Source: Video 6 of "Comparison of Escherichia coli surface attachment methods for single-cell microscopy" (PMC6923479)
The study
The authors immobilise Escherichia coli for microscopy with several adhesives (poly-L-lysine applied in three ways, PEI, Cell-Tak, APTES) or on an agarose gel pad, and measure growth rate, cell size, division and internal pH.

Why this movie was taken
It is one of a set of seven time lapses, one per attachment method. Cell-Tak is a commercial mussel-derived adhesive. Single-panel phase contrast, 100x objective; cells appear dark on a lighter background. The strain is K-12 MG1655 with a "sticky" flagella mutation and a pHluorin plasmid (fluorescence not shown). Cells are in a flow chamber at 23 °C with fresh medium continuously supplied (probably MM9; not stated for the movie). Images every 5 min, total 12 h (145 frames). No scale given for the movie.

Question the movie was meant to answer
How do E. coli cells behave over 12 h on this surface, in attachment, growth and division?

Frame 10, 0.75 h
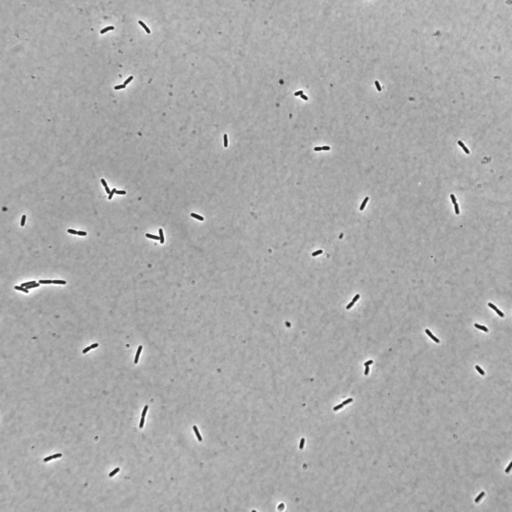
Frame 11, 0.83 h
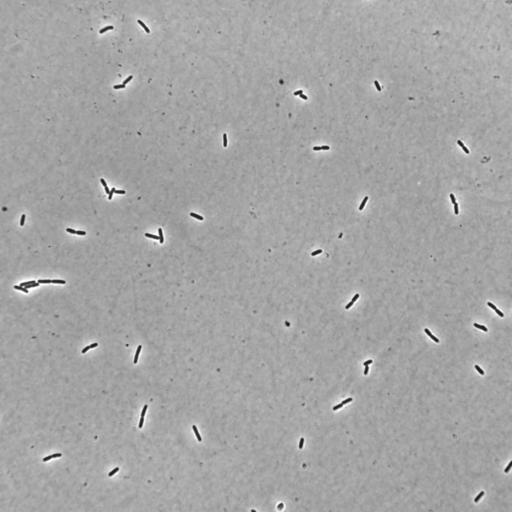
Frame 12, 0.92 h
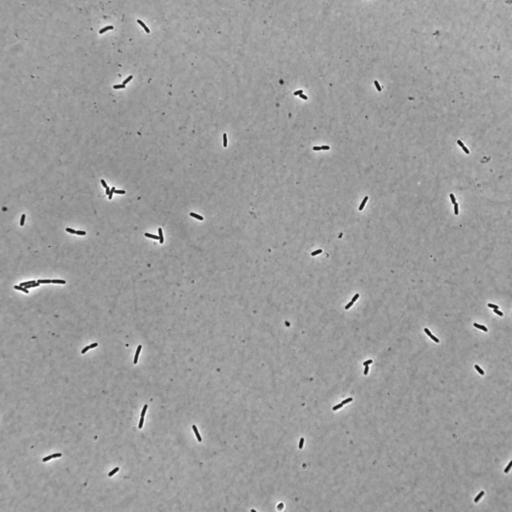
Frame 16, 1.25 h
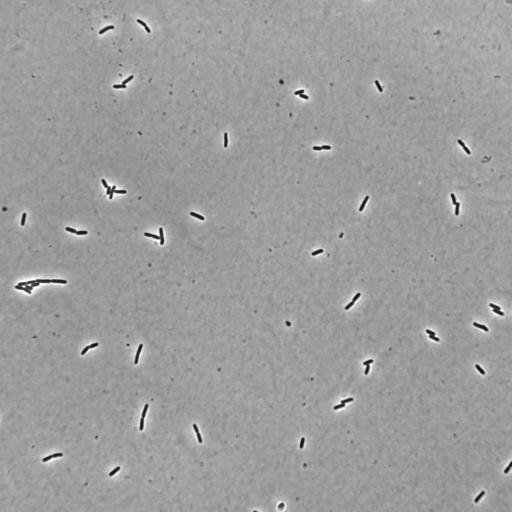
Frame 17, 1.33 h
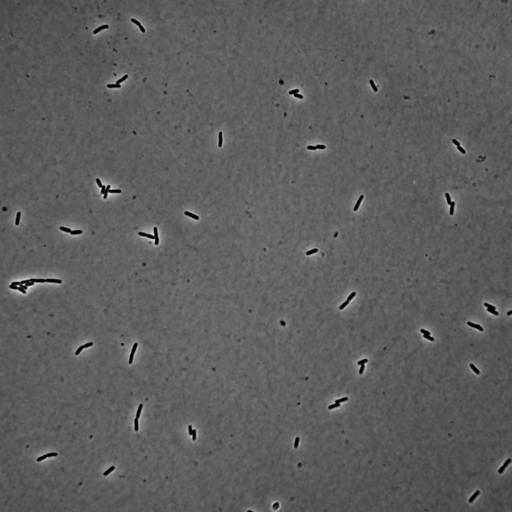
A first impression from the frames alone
One colony tip stays pinned for hours while cells behind it divide and the opposite end moves. Seen: from about 1.25 h to 6.25 h the inward-facing tip advances by only about a cell width relative to nearby debris and isolated families, although the cluster gains many cells. From about 4.2 h the opposite end moves outward, and rods behind the tip buckle, stagger and pile up sideways. After about 6.8 h the tip advances slowly. Established: old poles of E. coli under agarose can adhere more strongly than the rest of the cell. Inference: a founder old pole (or one sticky flagellar patch) at this tip may act as a long-lived anchor that survives several divisions and sets which way the colony expands. The central rod, with one fixed and one moving end at 5.5-6.25 h, could be a second example. Unequal growth at the two ends or local gel friction could look the same.

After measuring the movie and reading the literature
Old cell ends often stay put in colonies
In 7 young E. coli families under a gel where sister cells slid past each other, the older end of all 14 cells moved less than the newly made end, a behaviour published in 2018, while the colony tip singled out here is not a special long-lived anchor.

The decisive tests cannot be run on this movie: no sister was removed, no mutant compared, no force measured, and there is only one gel-pad movie. What follows is what the pixels show; cause is borrowed from the literature.

The reader proposed that the inner tip of the large left colony is held for hours by an old founder pole, which sets the direction of growth. The movie is almost certainly the gel-pad one (MOESM6 shows free cells arriving).

After registration on debris, the tip does advance only about one cell width. But it sits, slips 4 px between frames 41 and 57, then sits again. From frame 9 to 57 the opposite end was stiller (1.0 px against 4.7), and ran outwards only afterwards. Parallel rods catch up with the tip by frames 80-85. A special anchor here is not supported.

The central rod is a better example, but a single one. Its right pole barely moves while its left pole travels 22 px between frames 26 and 74, and the constriction lies near mid-length, so both halves grew. After about frame 78 its right daughter shows no clear growth, so later stillness means little. Its pole age is unknown and debris lies beside it.

Pole age can be read after the first division seen. I fitted 12 two-cell families. Old poles moved less than new poles in 18 of 23 cells. Geometry matters: in 7 families whose sisters slid alongside, 14 of 14 did so, and 10 of 10 in the second half of the window; in families E, F, K and L, still end to end or hinged, only 2 of 7 did. Family-mean asymmetry was positive in 9 of 12 (p=0.034), but 7 of 10 (p=0.084) without two poor fits. The claim therefore covers sliding pairs only.

Moderate old-pole adhesion, overcome when sisters push end to end, would give this. So, in part, might crowding and gel friction. Duvernoy and colleagues demonstrated old-pole adhesion in E. coli under agarose by laser ablation and force microscopy, with buckling, repositioning and rupturing foci. Nothing mechanistic is left as new. The source paper does not report it: all four main figures, the supplement text, SI Fig 1 and the text read concern growth, size, pH and flatness. The adhesive-surface movies gave too few usable rods for a control.

Conclusion: an ordinary, already published behaviour, seen in 7 sliding families; the special tip anchor is unsupported, and the sticky-flagella idea is untested.

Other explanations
1. Steric push and gel friction without special poles. For: mobility follows geometry (14 of 14 sliding vs 2 of 7 end-to-end or hinged); sisters pressed together by the gel may draw their centres together. Against: 10 of 10 old poles remain stiller in the second half of the window, mostly after overlap exists. Not excluded; 0.35 as the main cause of the population pattern, 0.5 as sufficient for the left tip.
2. Growth arrest or unequal growth in the central rod: may explain stillness after about f78, when the right daughter shows no clear growth. Against for f26-f74: the constriction is near mid-length, so both halves grew while one pole stayed fixed. Local friction or the debris speck beside that pole remain possible. Pole age there is unknown because its birth was not seen.
3. A founder anchor that survives several divisions and sets expansion polarity: the opposite end was stiller in f9-f57, the tip slipped one cell width in f41-f57 and was caught up at f80-85. 0.07.
4. Sticky-flagellar patch: untested; no flagella image or mutant. Below 0.1.
5. Registration artefact: residuals about 1 px cannot give 3 px pole differences within one cell.

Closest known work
PMC5856753 (Duvernoy 2018, Nat Commun), opened, nearest. Same: E. coli between glass and agarose, stronger old-pole adhesion, the asymmetry parameter A, daughters elongating towards each other, buckling and repositioning, rupture of adhesion foci, oldest cells at the periphery. Differs: laser ablation, adhesin mutants and force microscopy, mainly 34 C (28 C lowers asymmetry); here strain EK03 at 23 C without those tests. Left as new: nothing mechanistic; only an uncontrolled observation in another strain and temperature.
PMC4208374 (2014, J R Soc Interface), opened in passages: friction and compression under agarose, the mechanical rival; cell-glass adhesion left untested there.
PMC6170782 (Ag43, clonal mixing), not opened: abstract concerns cell-cell adhesion.

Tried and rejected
First registration drifted about 1 px and was replaced. Left-end positions clipped at the array edge were remeasured unclipped. G0 founder asymmetry has no pole age; some tracks were of non-growing specks. Control-movie test crashed, then had too few rods. A speck tracker in MOESM6 lost its target. My earlier reading that the central rod's still end was simply growth arrest from f66 is withdrawn: length measurement shows some growth to f78, and both halves grew before division. My earlier family p=0.034 is not robust to dropping D and F (0.084). Families were those already divided by f16-20 and pole seeds were placed by hand; late dividers were not counted.

